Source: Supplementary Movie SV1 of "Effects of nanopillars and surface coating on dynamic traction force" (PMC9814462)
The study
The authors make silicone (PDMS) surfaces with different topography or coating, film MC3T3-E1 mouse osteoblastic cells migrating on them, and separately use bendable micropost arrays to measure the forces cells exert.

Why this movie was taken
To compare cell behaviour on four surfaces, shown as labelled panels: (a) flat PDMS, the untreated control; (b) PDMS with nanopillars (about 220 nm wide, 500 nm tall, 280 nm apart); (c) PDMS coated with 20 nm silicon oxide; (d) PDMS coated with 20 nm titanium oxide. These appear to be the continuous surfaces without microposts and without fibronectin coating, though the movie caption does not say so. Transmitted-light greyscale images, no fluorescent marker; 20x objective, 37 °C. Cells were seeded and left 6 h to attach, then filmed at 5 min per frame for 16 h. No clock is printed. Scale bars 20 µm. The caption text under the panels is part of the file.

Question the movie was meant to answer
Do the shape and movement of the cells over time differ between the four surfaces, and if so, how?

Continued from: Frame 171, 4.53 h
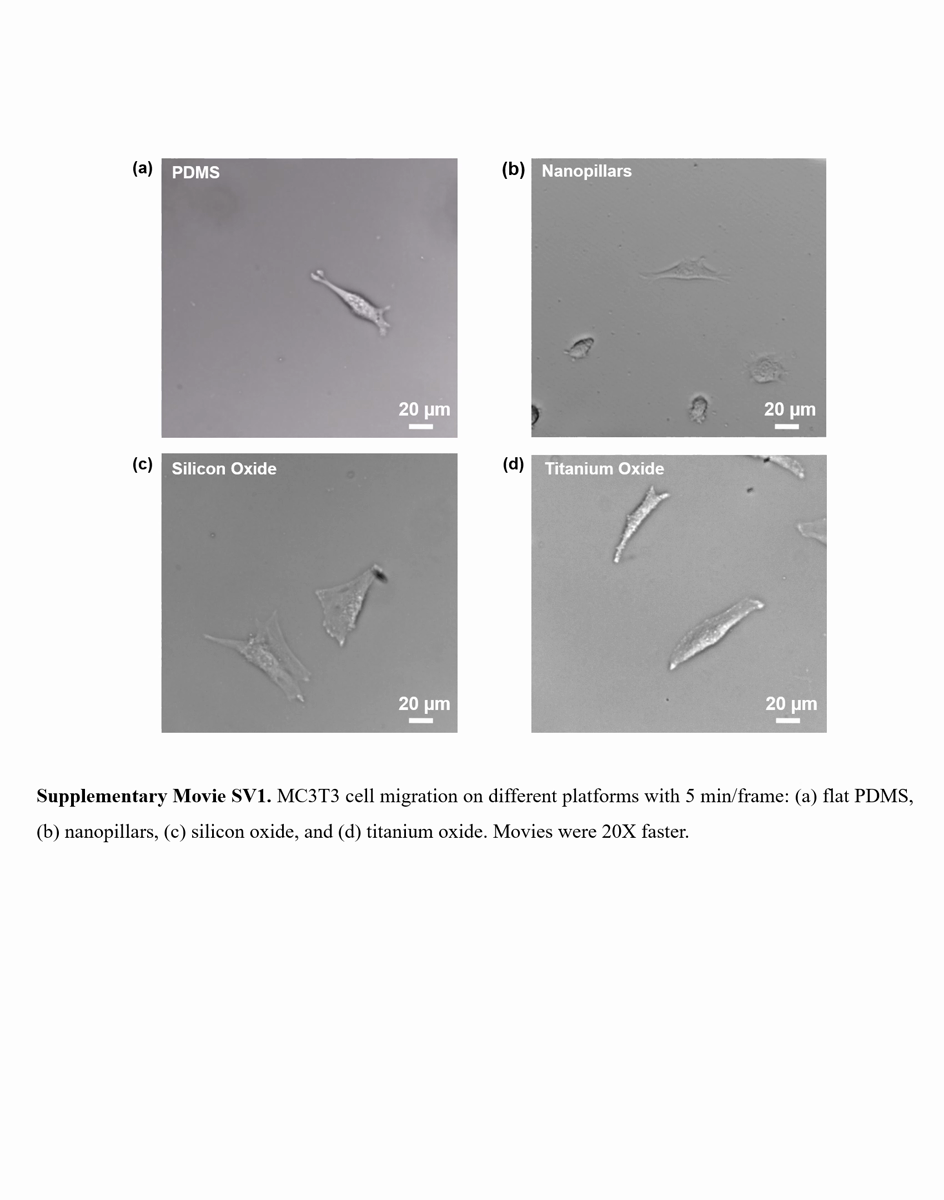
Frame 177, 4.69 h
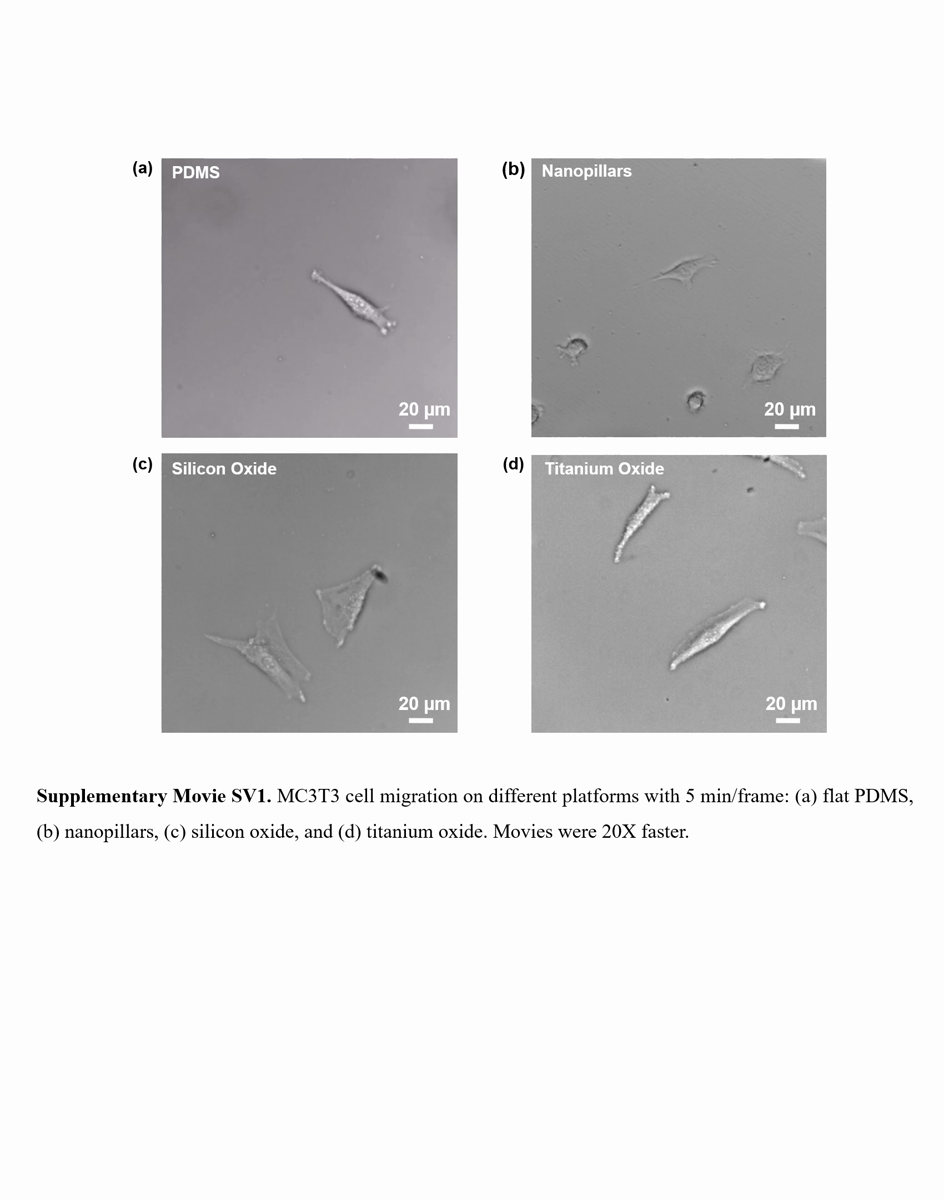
Over these 10 min, the nanopillar cells again reshape fastest, each in its own way. The upper cell keeps a length of roughly 70–75 µm but changes axis: it draws in one arm, turns that end upward into a broader tip, thins the opposite end into a trailing thread and gains a pointed corner beneath its body. It thus swaps a symmetric stretch for a front and a tail, as if one end released and re-formed while the other end and a side point held. The flat cell with radial spikes becomes narrower and more angular; those spikes may be retraction fibres or filopodia. The lowest compact cell rounds to under 20 µm, while the left one rounds its body but sends lobed processes to one side. Protrusion and release thus occur together, out of step between cells, which argues against a shared disturbance.

The flat PDMS cell keeps its roughly 80 µm spindle and remodels only its tips, supporting my view that its end adhesions now bear tension.

On titanium oxide, the large cell slims between stationary ends, consistent with contraction against firm anchors. On silicon oxide, the left cell's arms stay in place, with only slight changes around the cleft.

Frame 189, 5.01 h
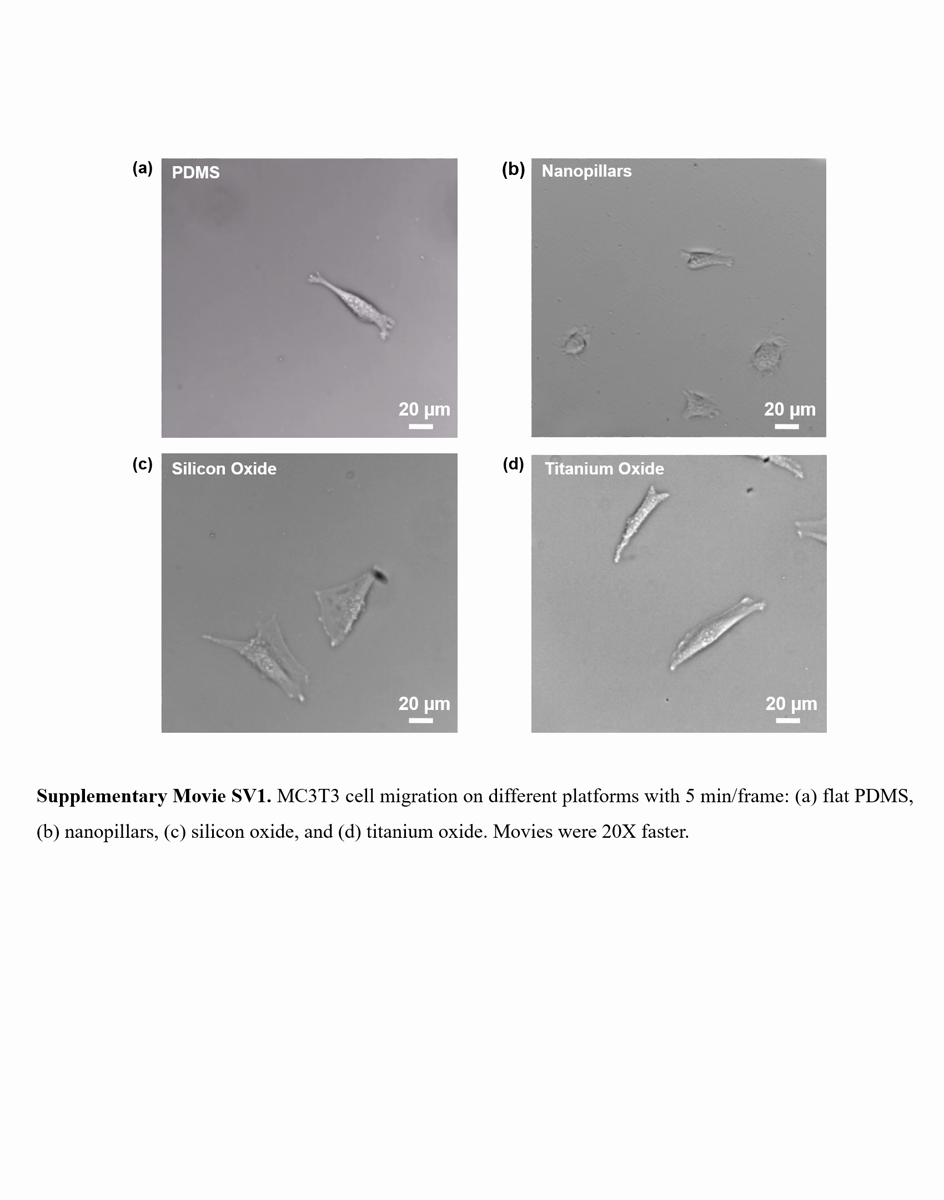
On nanopillars, the upper cell completes something close to a full crawling step. It keeps its thin trailing process until 4.96 h, stretching to roughly 80 µm as its front advances, then loses that end by 5.01 h and shortens to about 45 µm. Its leading end keeps a gain of about 15 µm, so this rear recoil, probably driven by myosin II, yields net displacement rather than just collapse.

The lowest nanopillar cell does the reverse: still a ball at 4.80 h, it puts out fine processes by 4.85 h and flattens into a pointed, roughly 30 µm shape by 4.96 h. Such fast re-spreading shows that its rounding was reversible and makes dying unlikely. The left cell withdraws its lobes and is ringed by fine spikes, perhaps filopodia or retraction fibres.

Elsewhere, adhesions apparently hold: the flat PDMS spindle forks its tips, and the large titanium oxide cell pushes out a small lobe near its upper end without travelling. Silicon oxide cells barely change.

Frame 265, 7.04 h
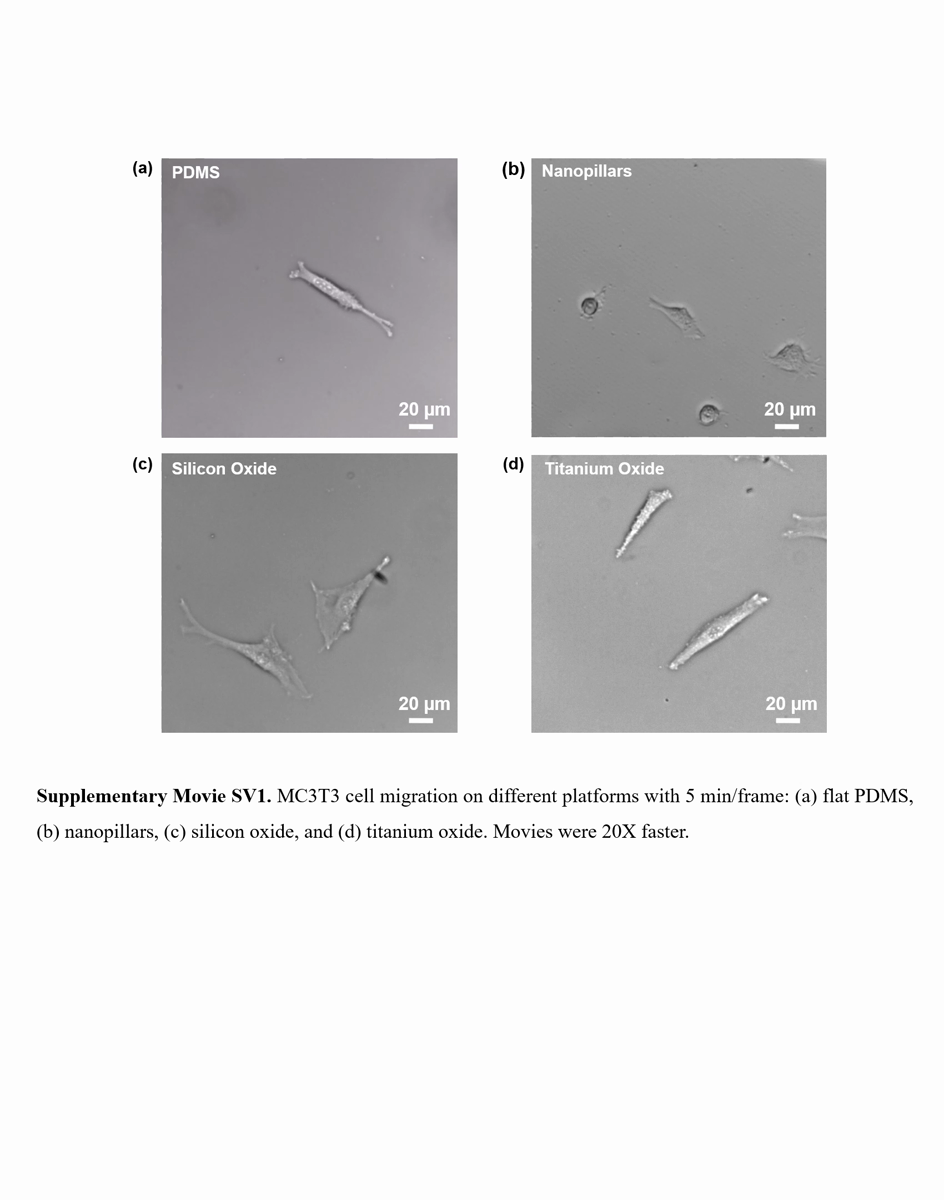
On nanopillars, the cells combine travel with repeated loss of grip. The upper cell rounds up at 5.44 h and again by 6.03 h, becomes a spindle by 6.37 h, a ball by 6.69 h and a spindle again by 7.04 h, ending roughly 55 µm away; its path can be followed from one 5 min image to the next. The left cell, until now compact, stretches into a spindle about 60 µm long near 6.1 h and is a ball again by 7.04 h, so it too can grip at both ends for a while. The lowest cell cycles between thinly spread and compact almost in place, so reversible adhesion alone does not give directed migration. The spiky cell flattens asymmetrically and shifts about 20 µm.

On silicon oxide, the left cell's narrow end advances roughly 35 µm and forks, while the opposite end stays put and the cleft largely disappears. Its polarity has probably reversed, so I was wrong to treat that end as the rear. Its neighbour's narrow tip also extends.

The flat PDMS cell moves its upper end out about 15 µm and thins its anchored lower end into a tail, perhaps the start of polarized crawling. Titanium oxide cells remain anchored; the large one reabsorbs its small lobe.

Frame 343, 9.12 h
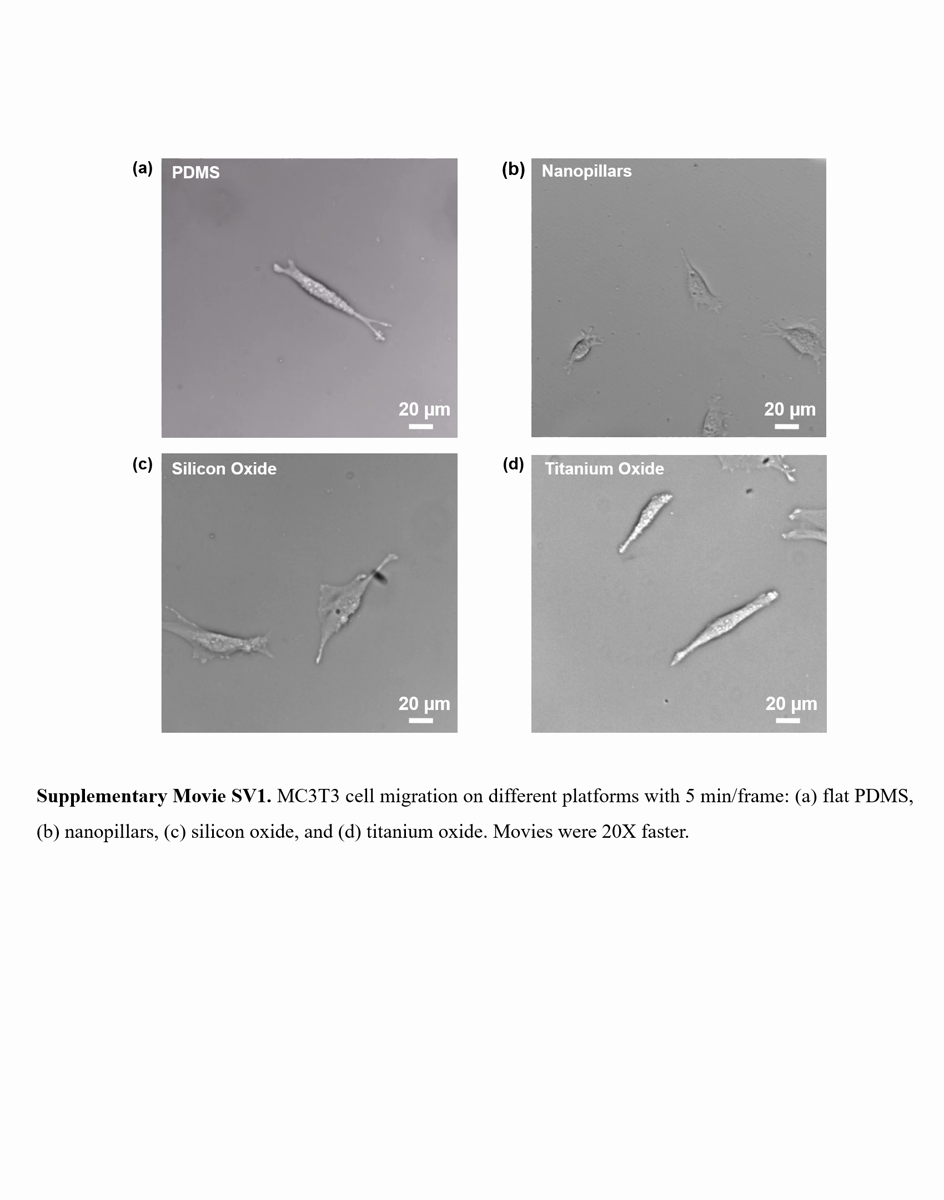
On silicon oxide, the left cell completes a crawl in the reversed direction. Its forked end reaches the edge of the field, and its old fan end pulls in, first between 7.73 and 8.08 h and roughly 50 µm in total by 9.12 h, while the body follows by about 40 µm. This supports the polarity reversal: the former fan has become a rear that myosin II tension probably released, so my "anchored" picture for this surface no longer holds. Its neighbour draws in one side corner and lengthens along one axis, still held at its tip.

Nanopillar cells wander. The central cell moves one way, backtracks as a ball by 8.08 h, then becomes a spindle, netting only about 30 µm. The lowest goes from ball to spread to ball to spread near its starting point. The left cell travels about 35 µm, largely compact, then re-extends.

On flat PDMS, the leading end advances about 15 µm while the tail forks and lags, so travel remains limited. Titanium oxide cells shift by less than 10 µm.

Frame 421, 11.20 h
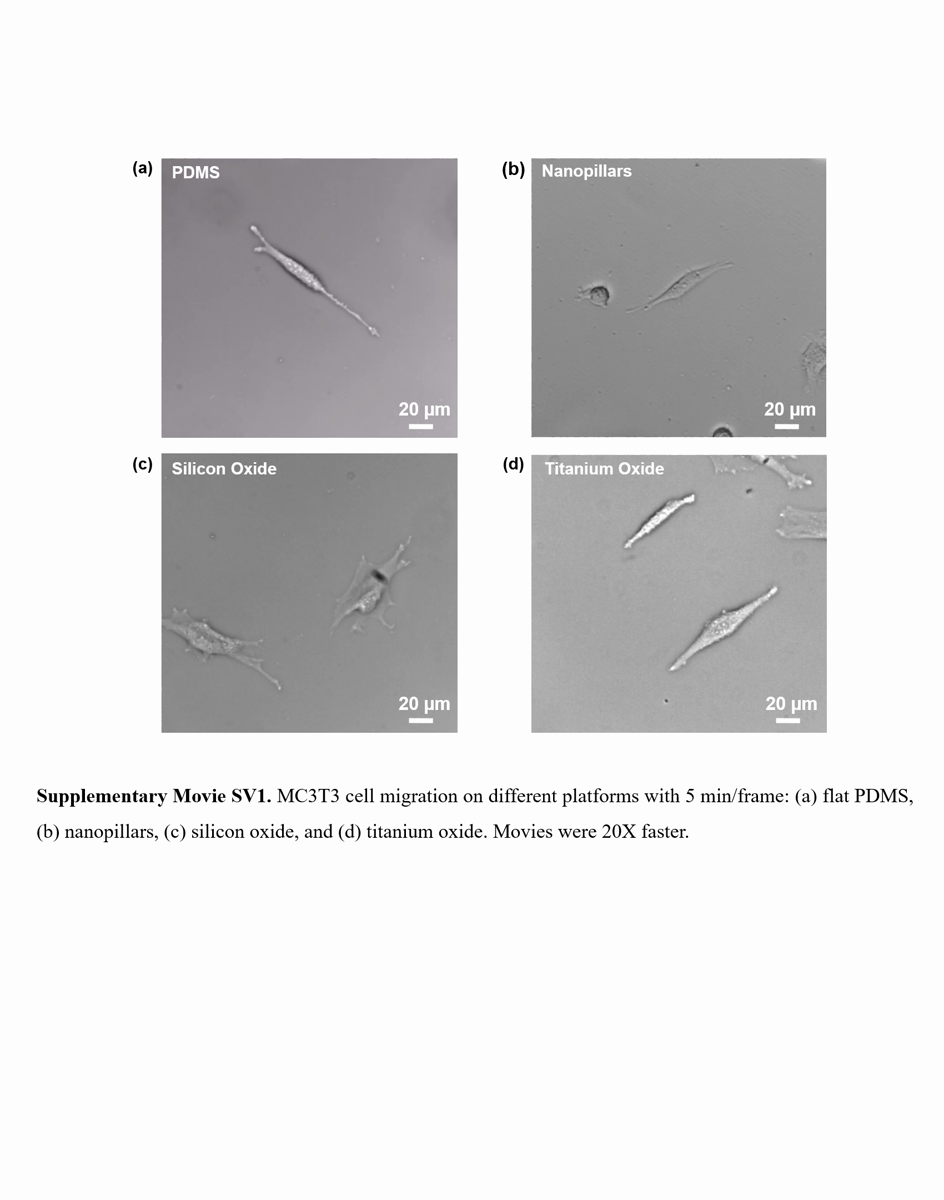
The flat PDMS cell now crawls with a clear front and rear. Its leading end advances roughly 35 µm and forks, the body follows by about 25 µm, and the lower fork merges into a thin, straight tail whose tip moves less than 10 µm. New front adhesions probably bear the load while rear release lags.

On silicon oxide, the right cell first runs its narrow arm out by about 30 µm, then branches it from 10.16 h and pulls in the opposite end by about 30 µm, mostly after 10.85 h, leaving short side processes. The left cell re-extends a process from its former rear, so the reversed polarity I described did not persist.

On nanopillars, the left cell moves roughly 45 µm with a compact body but puts out branched processes around it, and from 10.6 h at both ends. Neighbouring specks stay fixed, so this is probably active crawling on small attachments rather than drift. The central cell is a spindle of about 80 µm at 9.76 h, snaps to a compact form by 9.87 h, spreads into a three-cornered shape and regains an 80 µm spindle, netting only about 15 µm. The lowest cell draws out into a thin spindle and leaves the field.

The large titanium oxide cell widens between fixed ends. The upper one advances one end about 20 µm, its first clear movement.

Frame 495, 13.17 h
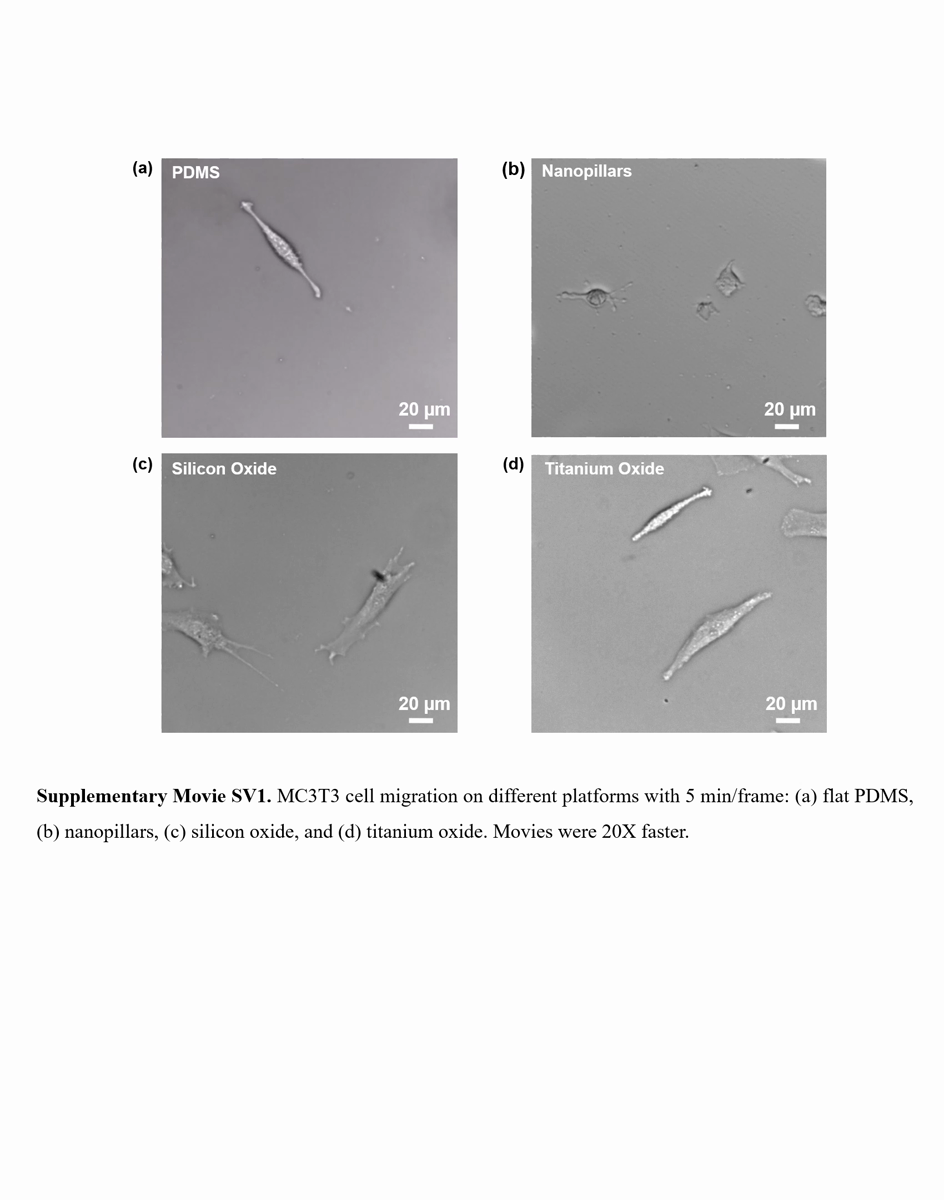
On flat PDMS, the cell releases its rear in two steps and completes a crawling step. Its front advances about 20 µm. The tail tip first slides in by roughly 25 µm, mostly between 11.8 and 12.1 h, then catches; by 12.51 h the cell's rear has pulled in along the tail, leaving a beaded thread that fades after 12.8 h and a small remnant where the tip had been. That fits myosin II tension tearing the tail from an adhesion stronger than the membrane link to it, so grip here is now substantial.

On nanopillars, the central cell goes from spindle to ball, spindle, compact form and three-pointed shape, then contracts again by 13.12 h. At 13.17 h a second small angular body lies about 30 µm from it, with no visible bridge; passing debris, fragmentation or a newcomer could explain it. The left cell stretches two long processes, its body jumps about 23 µm along one of them between 11.63 and 11.79 h, and it later returns roughly 40 µm, so its movement is probably powered by its own pull but lacks persistence. The view at 12.59 h repeats the opening image and is out of sequence.

On silicon oxide, the right cell re-extends the end it had withdrawn, becoming a 110 µm spindle, while the left cell's lamella shrinks to thin, probably retraction, threads. A new cell spreads in at the field edge.

The upper titanium oxide cell moves both ends about 10 µm forward, suggesting slow, coordinated crawling; the large one shifts similarly little.

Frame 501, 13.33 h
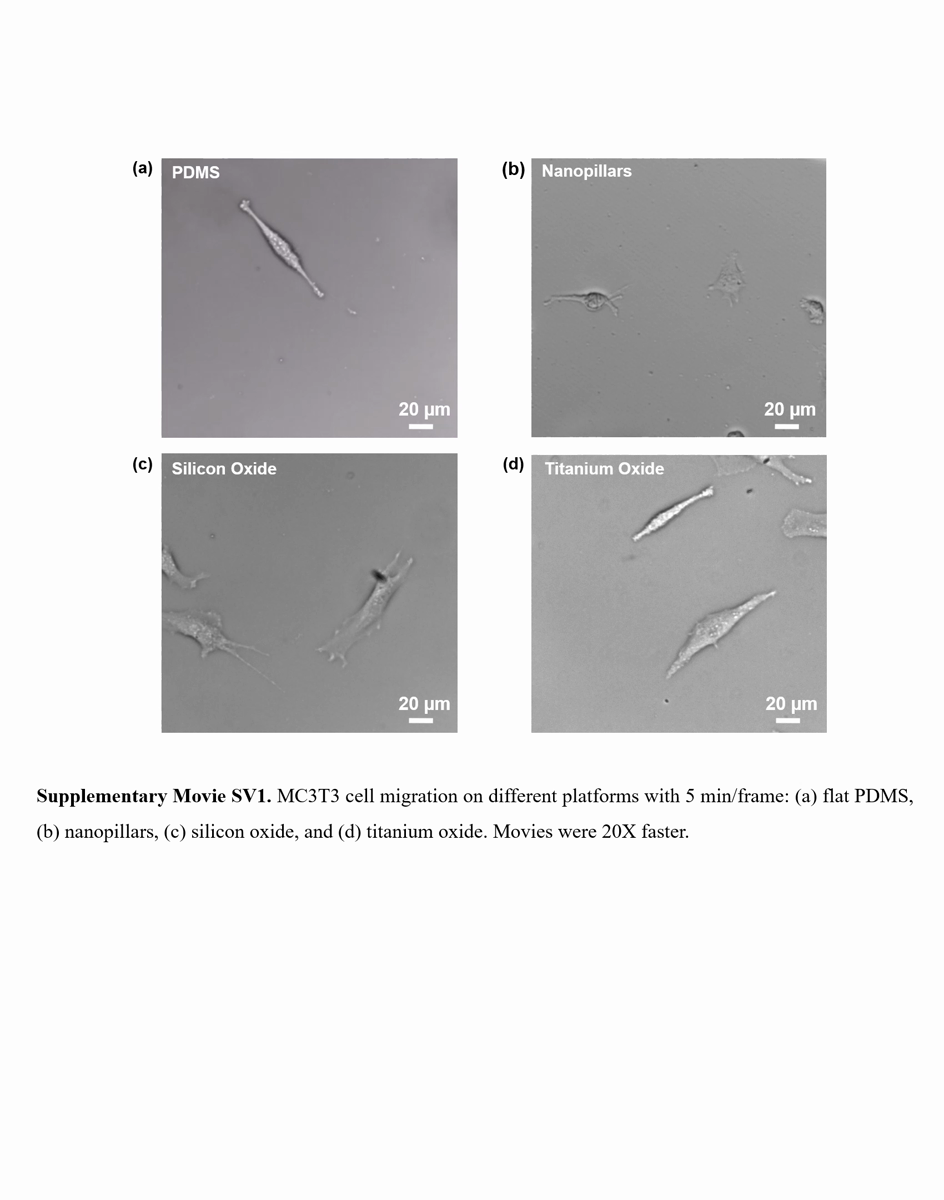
On nanopillars, the central cell is spreading again as a single body. By 13.28 h the smaller of the two angular bodies is gone, and by 13.33 h the remaining one has flattened until it barely shows contrast, with one pointed corner. That makes a lasting division unlikely. The small body was never visibly joined to this cell, and the cell does not gain outline area as it vanishes, so passing debris or a loose fragment is more likely than a lobe pulled back in.

The left nanopillar cell also gains hold. It lengthens its long process by about 10 µm, then changes from a round body to a lens shape between 13.31 and 13.33 h, as if contraction now pulls against grip at both ends. The lowest cell does the opposite, bunching into a compact body at the field edge, so gain and loss of grip remain uncoordinated.

On flat PDMS, the cell keeps its spindle after rear release. On silicon oxide, the left cell swells out a small lamella beside its body while its threads persist. Titanium oxide cells barely change.

